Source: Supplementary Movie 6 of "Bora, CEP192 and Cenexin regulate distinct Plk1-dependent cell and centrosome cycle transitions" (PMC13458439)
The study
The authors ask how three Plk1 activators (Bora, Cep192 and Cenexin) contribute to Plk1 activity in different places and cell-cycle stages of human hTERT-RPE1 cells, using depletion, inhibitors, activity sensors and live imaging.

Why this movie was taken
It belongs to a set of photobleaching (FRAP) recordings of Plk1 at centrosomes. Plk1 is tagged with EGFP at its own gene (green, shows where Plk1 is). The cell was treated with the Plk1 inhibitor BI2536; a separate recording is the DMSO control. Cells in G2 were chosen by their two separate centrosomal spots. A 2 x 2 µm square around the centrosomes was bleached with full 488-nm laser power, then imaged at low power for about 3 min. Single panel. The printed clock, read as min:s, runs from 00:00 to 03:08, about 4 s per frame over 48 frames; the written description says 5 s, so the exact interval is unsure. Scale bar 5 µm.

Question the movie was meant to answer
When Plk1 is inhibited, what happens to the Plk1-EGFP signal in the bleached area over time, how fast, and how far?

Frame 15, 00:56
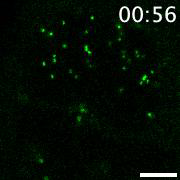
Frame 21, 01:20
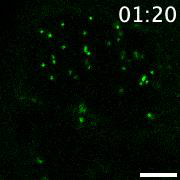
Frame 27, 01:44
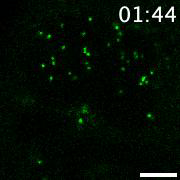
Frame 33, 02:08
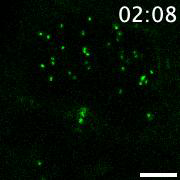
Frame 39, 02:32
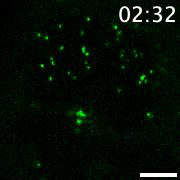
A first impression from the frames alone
Centrosomal Plk1-EGFP recovers in two steps, with a late acceleration instead of a steadily slowing curve. Seen: slow return to about a quarter of the pre-bleach signal by frame 15, little net gain until about frame 29, then a faster climb to about three quarters by frames 42-45. Known: one-step exchange with a constant pool should slow monotonically. Inference: a second process joins late. Candidates are one or both centrosomes moving into focus, new docking sites being made while Plk1 is inhibited, or delivery of unbleached Plk1 on mobile pericentriolar material. Most nuclear puncta do not brighten together, so whole-field refocusing is unlikely. Fitting a single exponential to such a trace would misstate both half-time and mobile fraction.

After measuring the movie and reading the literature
One of two centrosomes recovers in two steps
In the single Plk1-inhibited cell available, one of two bleached centrosomes regains its Plk1 glow without a late speed-up while its neighbour stalls and then more than doubles at about the time it shifts position, so movement is the likelier cause but is not proven.

The cause of the late rise is untested: there is no z-stack, no second marker, and one inhibited cell. What can be shown is narrower. In 1 of 2 centrosomes, in 1 of 1 BI2536 cell, Plk1-EGFP recovery stalls and then speeds up.

Recovery is slow overall. One frame after the bleach frame the pooled signal is 0.04 here and 0.43 in the DMSO movie. The paper already says inhibition affects recovery kinetics.

The pooled shape depends on the region measured. A wide fixed box gives 0.41 of the clipped pre-bleach value at frame 15, 0.55 at 29 and 0.77 at 48, with almost equal slopes before and after frame 29. A disc following the pair, with local background, does show a middle slowdown and late rise.

The two centrosomes differ. The upper one stalls at about frames 15-28, then more than doubles by 42-45. The lower one has no significant late-minus-middle acceleration, although it has a brief faster stretch at frames 29-36, and one of its two apertures slightly favours a step at the very end. A supply shared by the whole cell should not spare it; that is inference.

The upper body also moves. Separation grows to 1.62 micrometres at frames 25-27 and falls to 0.9 by 42, and upper brightness runs opposite to it. The body ends as two foci. I infer that it shifted or turned through the single optical plane. Three measurements speak against this: its width does not narrow as it brightens, the stall begins before the separation grows, and brightness keeps rising after separation has settled. A fourth caution is that the DMSO spots also draw closer, without a late step. Real late loading, or capture of unbleached material, therefore stays open.

Control movies are mixed. By the same pooled slopes, the late part is steeper than the middle in 2 of 5, siControl and siCep192. The first is a small dip and return in a noisy trace; the second accompanies two centrosomes converging into the disc. Neither establishes a second process, and together they show that such a slope change need not involve the drug. Tracking single centrosomes in controls failed.

Fig. 2 shows averaged curves only for siRNAs; Supplementary Fig. 2, with the inhibited cells, could not be opened. Two relevant earlier papers were not readable. For this cell, the two centrosomes should be measured separately and through depth before a mobile fraction is read.

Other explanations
1. Real late loading or new docking sites at one centrosome (about 0.22). For: upper flux more than doubles without sharpening; rise continues after separation steadies. Against: the neighbour about 1 um away shows no significant late-minus-middle acceleration; seen in 1 of 2 centrosomes. Not tested: total signal through z.
2. Arrival or merging of unbleached pericentriolar material (about 0.12). For: flanking foci appear late; upper body ends as two foci and its fitted width grows at f45-47 (2.98 to 3.46 px). Against: no focus was seen entering it, but foci were not tracked, so this is weak.
3. Spot overlap or ROI geometry as sole cause (about 0.06). For: fixed-box result varies more than twofold with position; Movie 2. Against: the rise survives a disc following the pair and a joint two-Gaussian fit.
4. Whole-field focus, laser change or splicing (about 0.02). Against: nuclear puncta flat in sum, no duplicates.

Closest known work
Nearest opened: PMC9156973 (passages). Drosophila centrosomal Polo FRAP, t1/2 about 10 s, with z sections and boxes linked across frames. Same: centrosome FRAP of the Polo kinase. Differs: fly embryo, and no Plk1 inhibitor FRAP or late step in the passages read.
PMC13458439 (source, passages): slower kinetics under BI2536; same experiment, no two-step shape found.
PMC7113694 (passages, review): GFP-PLK1 FRAP, Gravin anchors about 12% at metaphase centrosomes; no late step in passages read.
PMC4880864 (passages): APC at centrosomes, fast then slow recovery, i.e. decelerating.
PMC3415426: title and abstract opening only; acquisition bleaching, not movement.
PMC2682011 (Kishi 2009) and PMC3107272 (Mahen 2011): the most relevant by title, not in the open collection, so untested.
Left as new: only the unequal recovery of two neighbouring centrosomes in one inhibited cell, of unproven cause.

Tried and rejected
Two-step recovery of both centrosomes: not supported (1 of 2). Whole-field focus: not supported by summed nuclear puncta. Narrowing of the upper spot as proof of focusing: looked for, not found. Per-spot tracking in Movies 1, 2 and 5 failed (trackers jumped or coincided; normalised values negative or above 10), so those values are discarded, leaving no per-centrosome control. Pooled traces in Movies 3 and 4 used automatically found centres and are noisy. The per-spot shape fits used overlapping three-frame averages, so their points are not independent; exp+step for the upper spot still leaves residual correlation of 0.60. Fixed-ROI model choice was ROI-dependent.

